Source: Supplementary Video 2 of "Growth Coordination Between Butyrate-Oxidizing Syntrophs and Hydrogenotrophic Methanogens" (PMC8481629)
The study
The authors grow defined cocultures of a butyrate-oxidizing bacterium and a hydrogen-using methanogen, and examine how the two partners grow and interact, using batch cultures and microfluidic chips.

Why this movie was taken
It is one of three chip tests that differ in which organism is loaded and in what order. Here the methanogen Methanococcus maripaludis (strain S2) was loaded first, and the chip was tilted so that more cells went into the left well. The chip was returned to horizontal and the channel washed. The bacterium Syntrophomonas wolfei (strain G311) was then pumped through the channel (protocol: 200 µl/h for 2 h, then flow lowered to 10 µl/h). The medium contained 10 mM butyrate; the chip was kept anaerobic. The two panels are the left and right wells, on opposite sides of the flow channel. No fluorescent marker is described; images are greyscale, and the microscopy mode is not stated. Scale bar 10 µm. A clock is printed in the first frame (00h:02min) but not in the last; incubation is stated as over 20 hours. Frame interval is not stated.

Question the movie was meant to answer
How are cells distributed between the two wells after the second organism is loaded, and how do the cells in each well change over time?

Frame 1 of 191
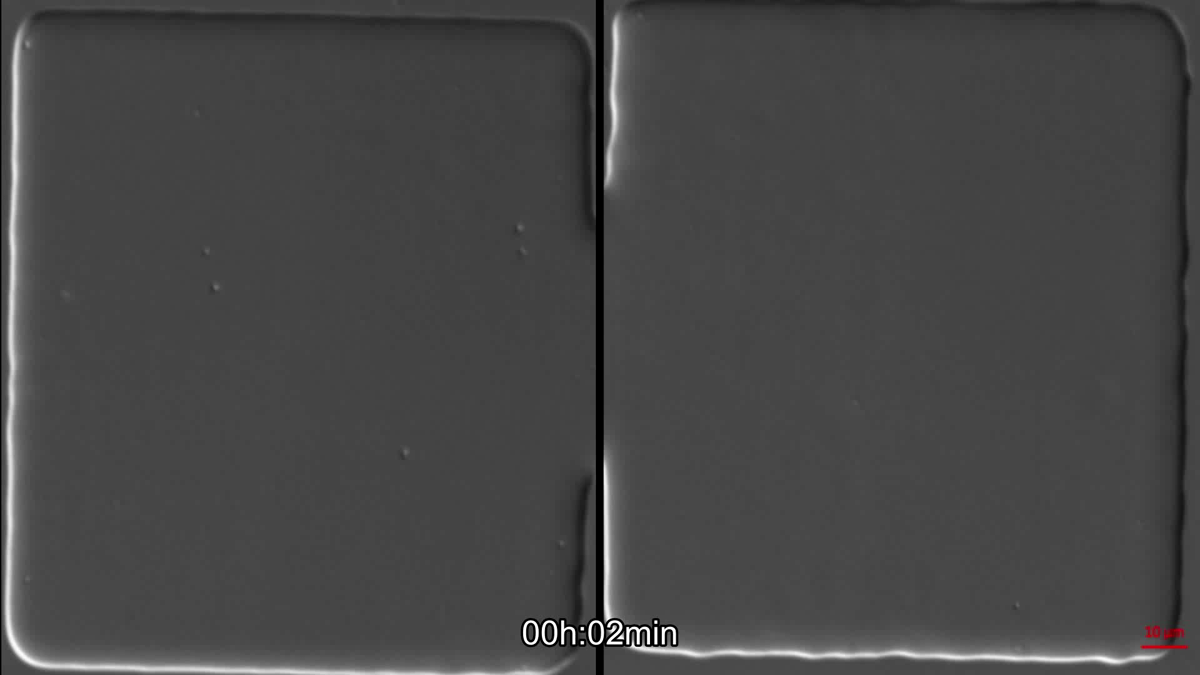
Two microbes that can live off butyrate only as a pair are being brought together here. From other work, *Syntrophomonas wolfei* oxidizes butyrate to acetate and hydrogen (sometimes formate), a reaction that yields energy only while hydrogen stays very scarce. *Methanococcus maripaludis* keeps it scarce by using the hydrogen to reduce CO2 to methane, which is also how it earns its own energy. The partners therefore gain by being close, since diffusion carries hydrogen between them. Each well opens through a gap in its inner wall onto the flow channel, which brings butyrate and later arrivals. The test is where the bacteria settle when methanogens are already lodged mainly on one side, and whether growth follows.

At 2 min the wells are nearly empty but biased as the tilt intended: the left well holds roughly ten tiny bodies, scattered singly or in loose pairs, while the right shows only one or two. Most are round and about 1–2 µm across, which fits methanogen cocci, although without a label some could be debris. No elongated rods like *S. wolfei* are evident, so the bacteria have probably not yet entered in number. Until they do, the methanogens probably have little hydrogen to grow on.

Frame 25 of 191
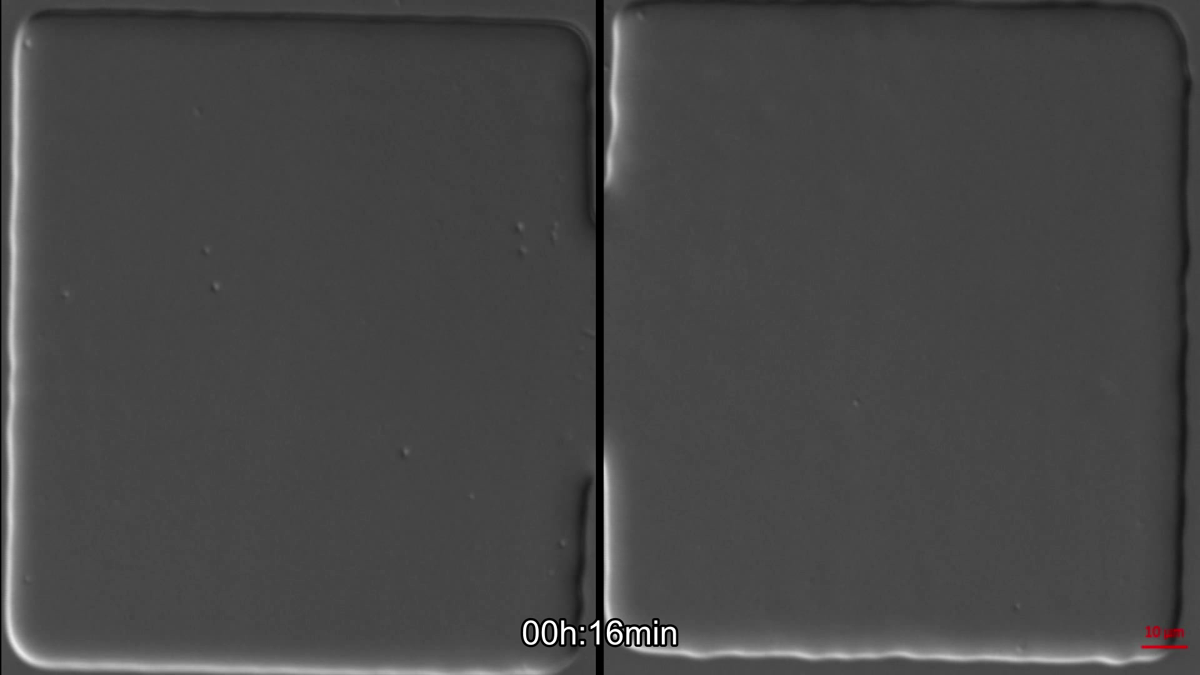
New cells are starting to enter the left well from the flow channel, the first likely sign of *S. wolfei* arriving. Until 14 min the original bodies hold their places. By 16 min several small, faint bodies have appeared just inside the opening and along the nearby inner wall, one group right beside the pair already lodged there. Some look slightly elongated, as short rods would, but they are too small to identify, and late methanogens carried in from the channel would look similar. Their sudden appearance near the opening fits delivery by flow, since neither species could multiply that much in two minutes.

The original cocci have neither moved nor divided, so they are probably stuck to the well floor. One blurred body near the outer wall sharpens by 16 min, which suggests it settled, unless focus shifted slightly. The right well gains at most one faint body, so the left-sided bias persists.

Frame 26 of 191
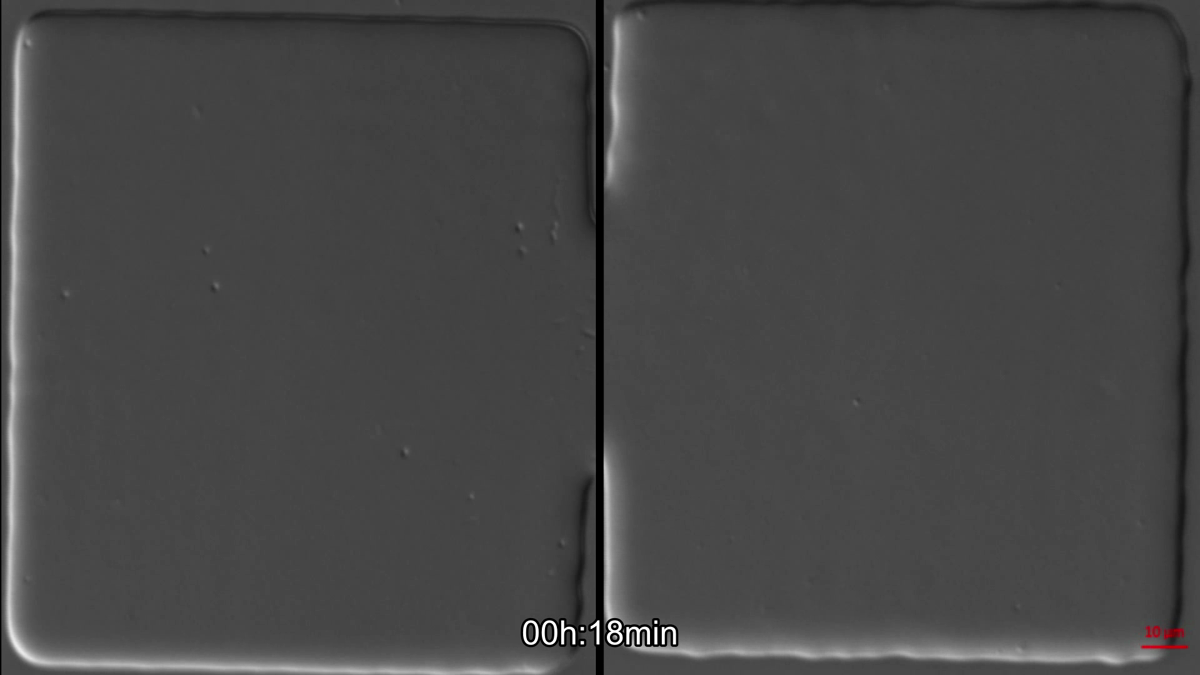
Cells keep arriving from the flow channel, and the left well is still taking up most of the ones that can be seen. Between 16 and 18 min a few more small bodies appear at its opening, and the group beside the lodged pair now forms a short, uneven string along the inner wall. Its slightly drawn-out shapes fit *S. wolfei* rods better than cocci, though they remain too small to identify. Slow water just inside the opening probably lets cells drop out of the stream there. Clinging to the methanogens is possible too, but other newcomers sit well away from any coccus.

A few very faint specks farther inside both wells may be cells still drifting above the floor, so the right well may be starting to receive some as well; they are close to the noise. The original cocci, including those near the outer wall, have not moved or divided, so the increase still reflects delivery, not growth.

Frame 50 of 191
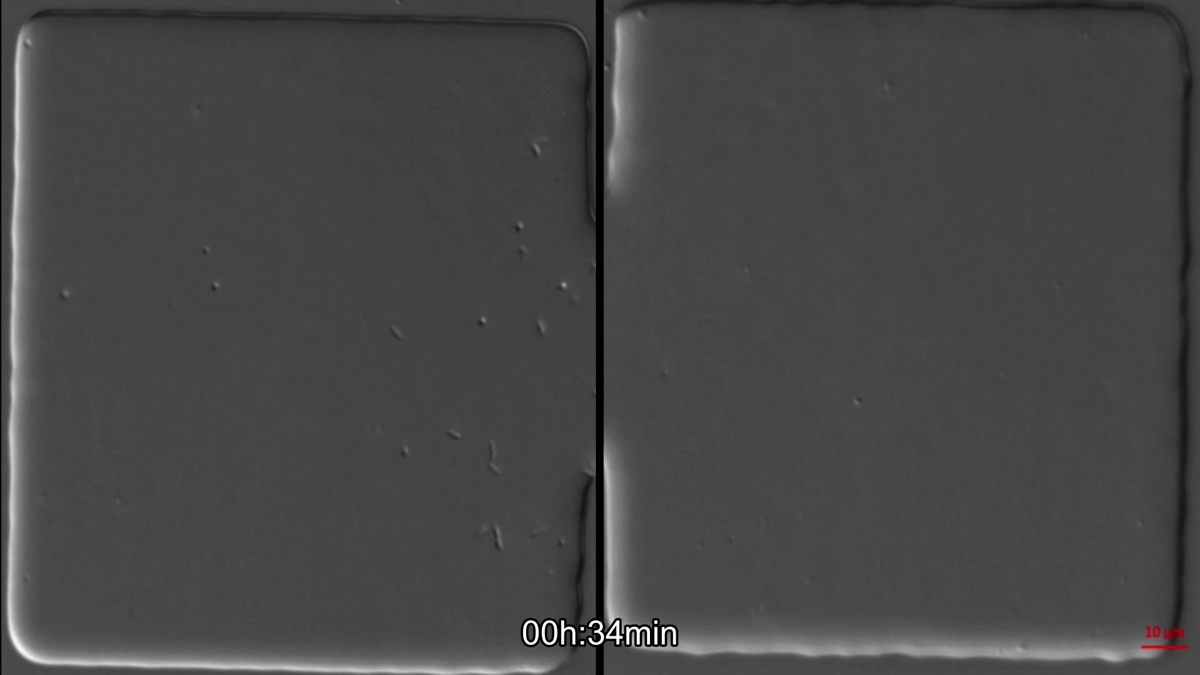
*S. wolfei* is now clearly colonizing the left well, where slender rods roughly 3–5 µm long stand out from the round methanogens. By 34 min about ten lie within some 40 µm of the opening, some end to end or in small clusters.

Many rods shift between time points before any hold still. The string noted beside the lodged cocci has broken up and left, with similar cells turning up farther along the inner wall, so it was not anchored to those methanogens. Slow eddies just inside the opening probably carry the rods; *S. wolfei* is described as weakly motile, so swimming may contribute. One rod has stayed put since about 26 min, which suggests it has stuck to the floor. Two new round bodies near the opening also persist; they could be late methanogens or upright rods.

The original cocci still neither move nor divide, so the gain is arrival, not growth. The right well shows only a few faint bodies and no clear rods, so the bacteria are settling on the methanogen-rich side, though unequal flow could explain this as well as attraction.

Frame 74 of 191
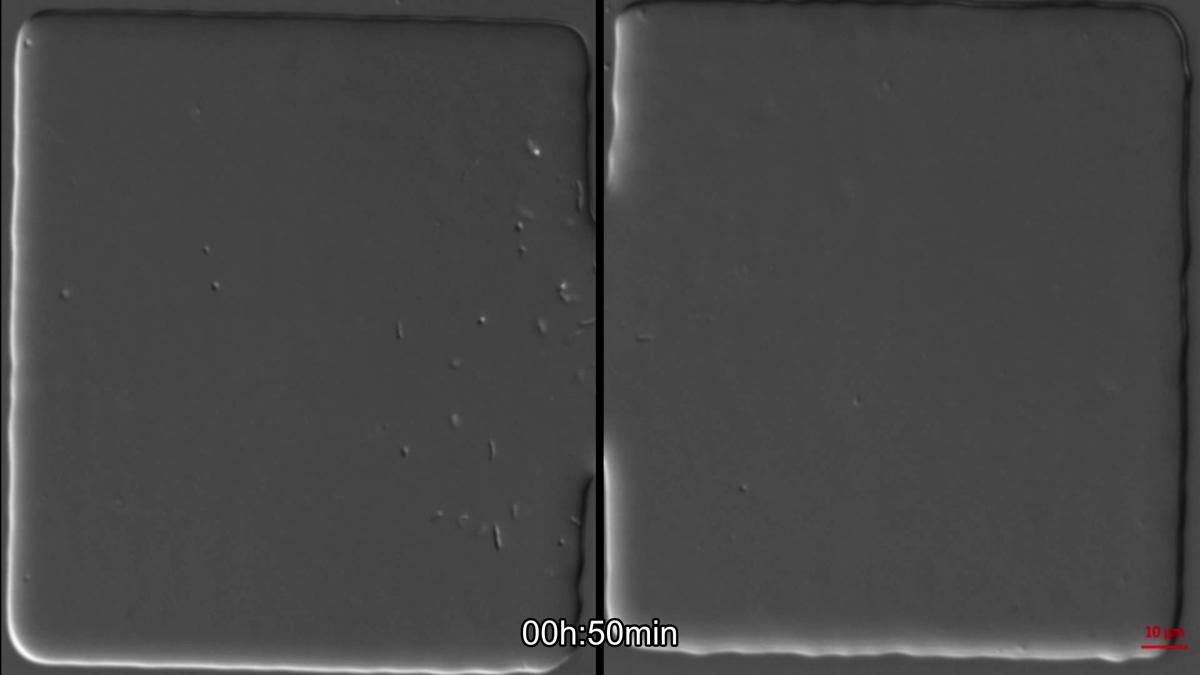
*S. wolfei* is passing from drifting to holding on in the left well, while more rods keep arriving. Two rods near the lower edge of the opening stay in place from 34 to 50 min, though the cell touching the end of one is gone by 36 min, so some contacts are brief. A rod farther inside tilts without leaving its spot, and another near the upper inner wall changes between elongated and compact, as cells tethered at one end might.

New cells collect beside the fixed lower rod by 38 min. By 42 min others lie along the upper inner wall, next to a round cell that settled at the opening around 30 min, and right beside one of the methanogens lodged there from the start. This last is the clearest meeting of the two partners so far, but by 50 min only a blur remains near that methanogen, so the rod was not firmly held. Single rods settle just as well away from cocci.

The right well also receives cells, including one short rod inside its opening at 50 min, but most faint bodies there shift position, so few have probably attached. The original cocci still show no division, so arrival and retention explain the gain.

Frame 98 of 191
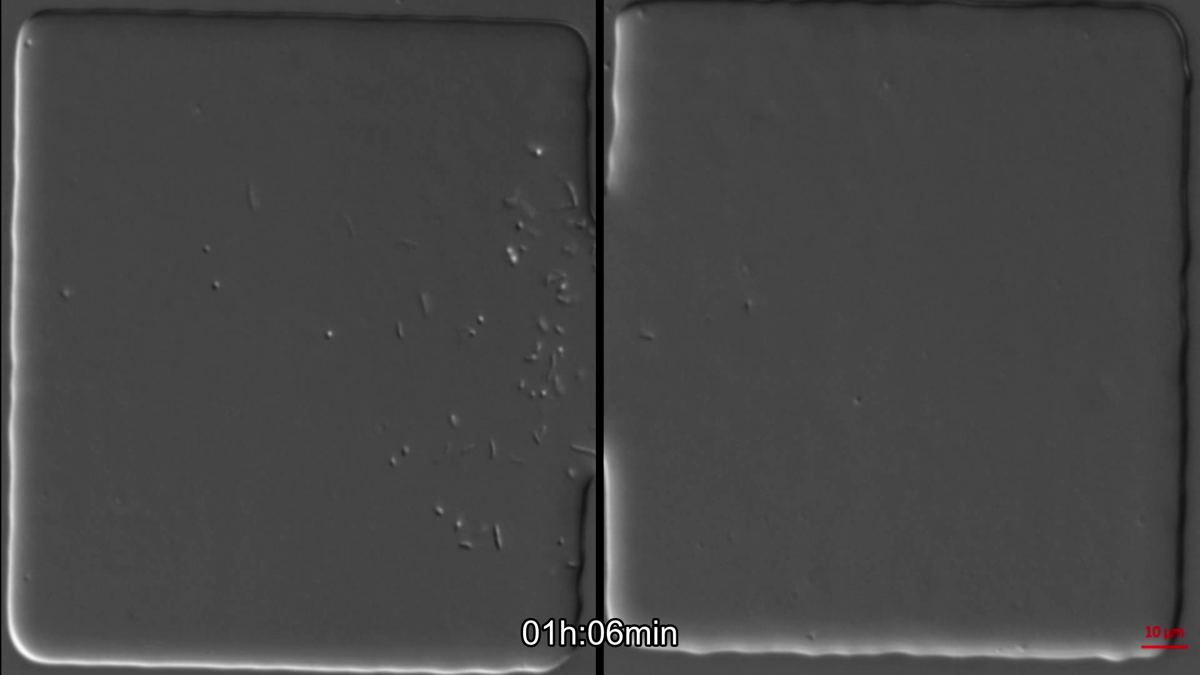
*S. wolfei* is now filling the mouth of the left well faster than before, and some cells are getting past it. The band along the opening roughly doubles between 50 and 66 min, mostly after 58 min. In other work *S. wolfei* paired with this methanogen takes about 57 h to double (PMC6093938), so this must be delivery and retention. Slender rods also turn up deeper, in the upper half of the well, but change position between time points and are probably still drifting or swimming.

One arrival does settle there: two faint bodies at 58 min give way by 60 min to a single compact body that stays put, either a coccus or a rod held end-on. More telling, two methanogens present from the start gain neighbours. A small body settles about 3 µm from one, roughly 40 µm inside the opening, by 62 min, and a tight group of cells lodges against the lower coccus of the pair by the inner wall by 66 min. The first appears as a separate faint body before it sharpens, so it is an arrival rather than a daughter cell. These are possible early pairs, but most newcomers still crowd at the opening, and the methanogens farthest in stay alone, so flow explains the pattern better than attraction.

The right well keeps its short rod, gains one settled body by 62 min and loses another, so its net gain is about nil.

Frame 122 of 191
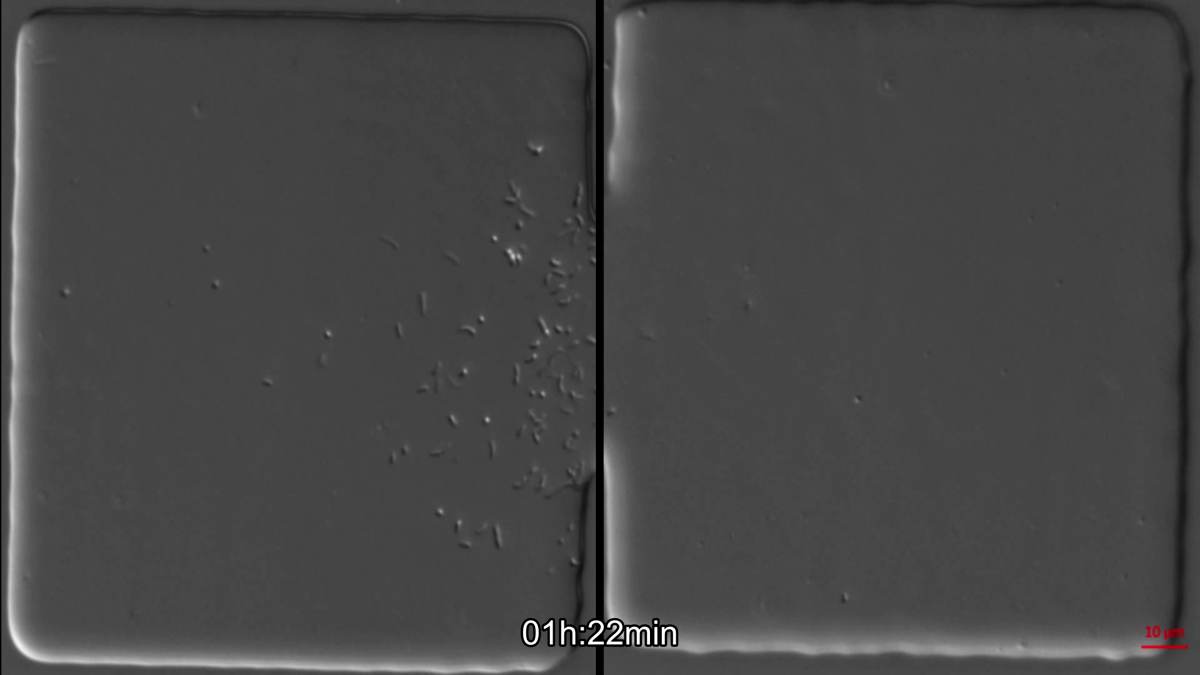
*S. wolfei* continues to accumulate at the mouth of the left well, and a few cells now settle deeper among the scattered ones. Between 66 and 82 min the crowd at the opening thickens steadily, with rods lying end to end or at angles and a new cluster forming at its lower edge. Such rapid gain still means delivery and retention, probably because loading is still under way.

Farther in, a small body stops about 70 µm from the opening by 74 min and stays. Another appears at 76 min, roughly 5 µm from the compact body that settled at 60 min, and looks slightly elongated by 82 min, as a loosely held rod might. Because that compact body came in with the bacteria, it may itself be a rod held end-on, so this is not necessarily a meeting of the two species. Slow circulation, diffusion or weak swimming could bring both cells there.

The original methanogens remain undivided, and the neighbour about 3 µm from one of them is still in place. In the right well, one new body settles far inside by 76 min while the short rod at its opening fades, detached or out of focus, so the left-sided bias widens.

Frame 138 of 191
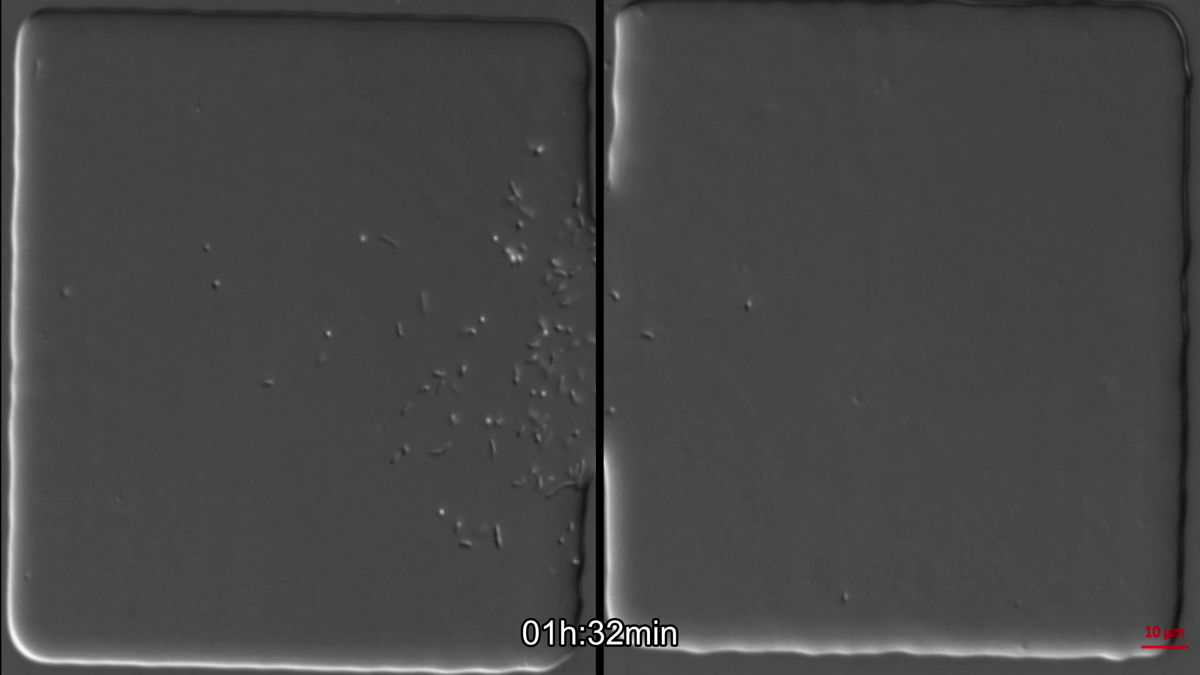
*S. wolfei* stops accumulating quickly in the left well, and the cells already there hold on. From 82 to 84 min the crowd at the opening looks much the same. By 86 min only a few of its loose rods have turned, moved or left, and from 88 to 92 min the rest barely change; over the whole ten minutes roughly nine in ten of the cells there keep their place and shape. Fewer cells are probably arriving, because the supply or flow has dropped, while most of those present have attached.

Deeper in, a compact body settles by 86 min within about 5 µm of a rod and remains. It could be a late methanogen or a rod held end-on, so this is a possible pair, not a proven one. The older cocci remain undivided, with no sign of growth.

In the right well, a small body lodges just inside the opening by 88 min. The short rod I thought might have detached reappears in place, so it had probably only gone out of focus; the deeper body now fading may be too. The left-sided bias remains strong.

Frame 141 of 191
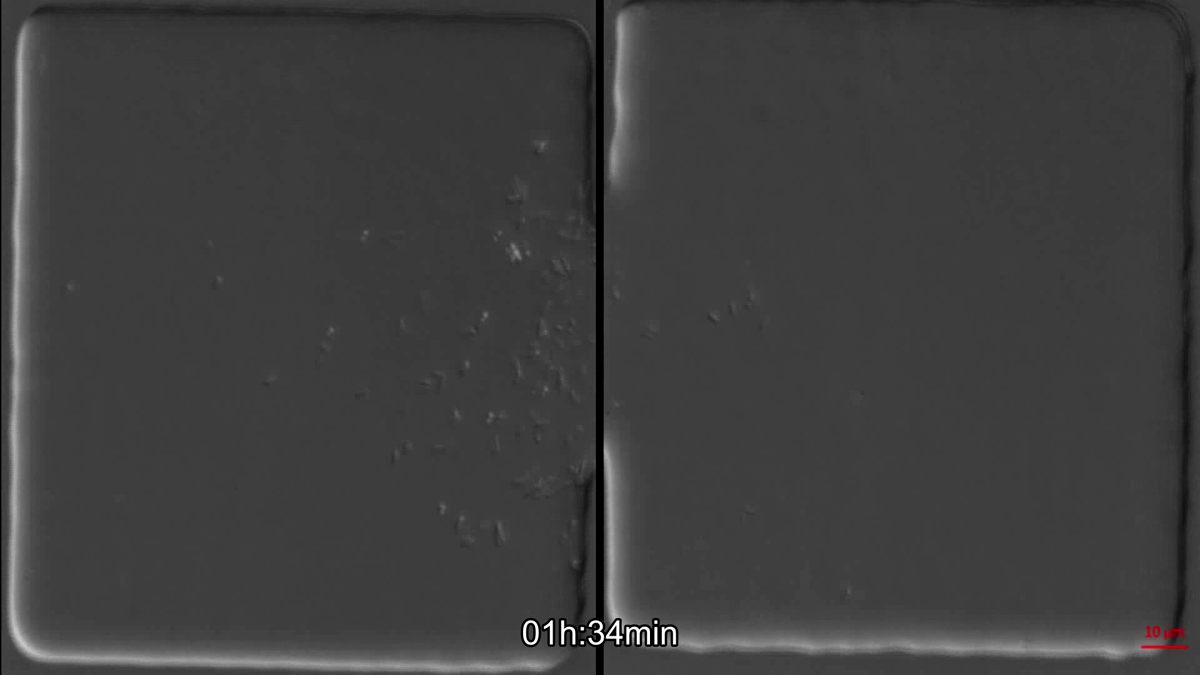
*S. wolfei* is being redistributed: the crowd at the left mouth abruptly thins while the right well gains. After ten minutes of near stillness, several rods and part of the cluster at the left opening vanish or fade by 94 min, as does a rod that had stood a little deeper. The view dims and the chip shifts by less than 1 µm at the same moment, so a small disturbance or pulse of flow probably swept weakly held cells away, although the brief softness of the image exaggerates the loss.

In the right well, two short, rod-like cells appear within about 8 µm of a body already lodged there, with a fainter one beside them. That body now looks drawn out, which suits a rod tipping over better than a methanogen. Flow probably carried the newcomers in, since growth could not produce them in two minutes.

Deeper in the left well most cells keep their places. The cell beside the compact body that settled at 60 min has moved slightly closer, to about 4 µm. In the deeper possible pair the rod is fainter and has begun to swing toward its compact neighbour. A small body also appears farther in. Doubled outlines on the deep cocci come from two moments overlapping in the image and are not evidence of division. The left-sided bias persists.

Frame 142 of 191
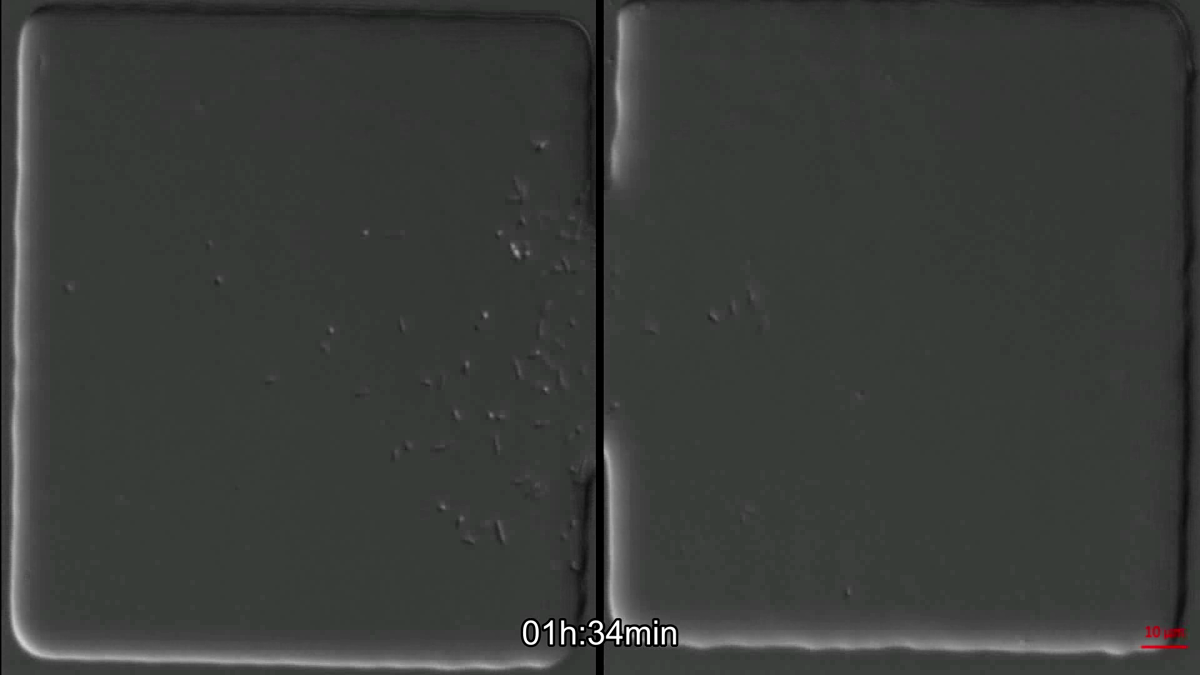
The thinning of *S. wolfei* at the left mouth proves real. The clock still reads 94 min, so little or no time has passed and no growth can be inferred, but in the clearer view about a third of the seventy or so bodies that filled the mouth at 92 min are gone or have turned. Most deeper cells, by contrast, are still there, so the change is not just dimming. Many of the cells at the opening were evidently held only weakly, whereas those deeper in had stuck more firmly or felt less flow.

The deep cocci that looked doubled are single outlines again, so the methanogens have not divided. The cell beside the compact body that settled at 60 min looks compact, but it stays about 4 µm away rather than 5, so it did move slightly. In the deeper possible pair the rod is still present and now points toward its compact neighbour, as a rod held at one end could.

The small body farther in and the newcomers in the right well also remain, which supports their being real cells, though not yet that they are attached. The left well still holds far more cells than the right.

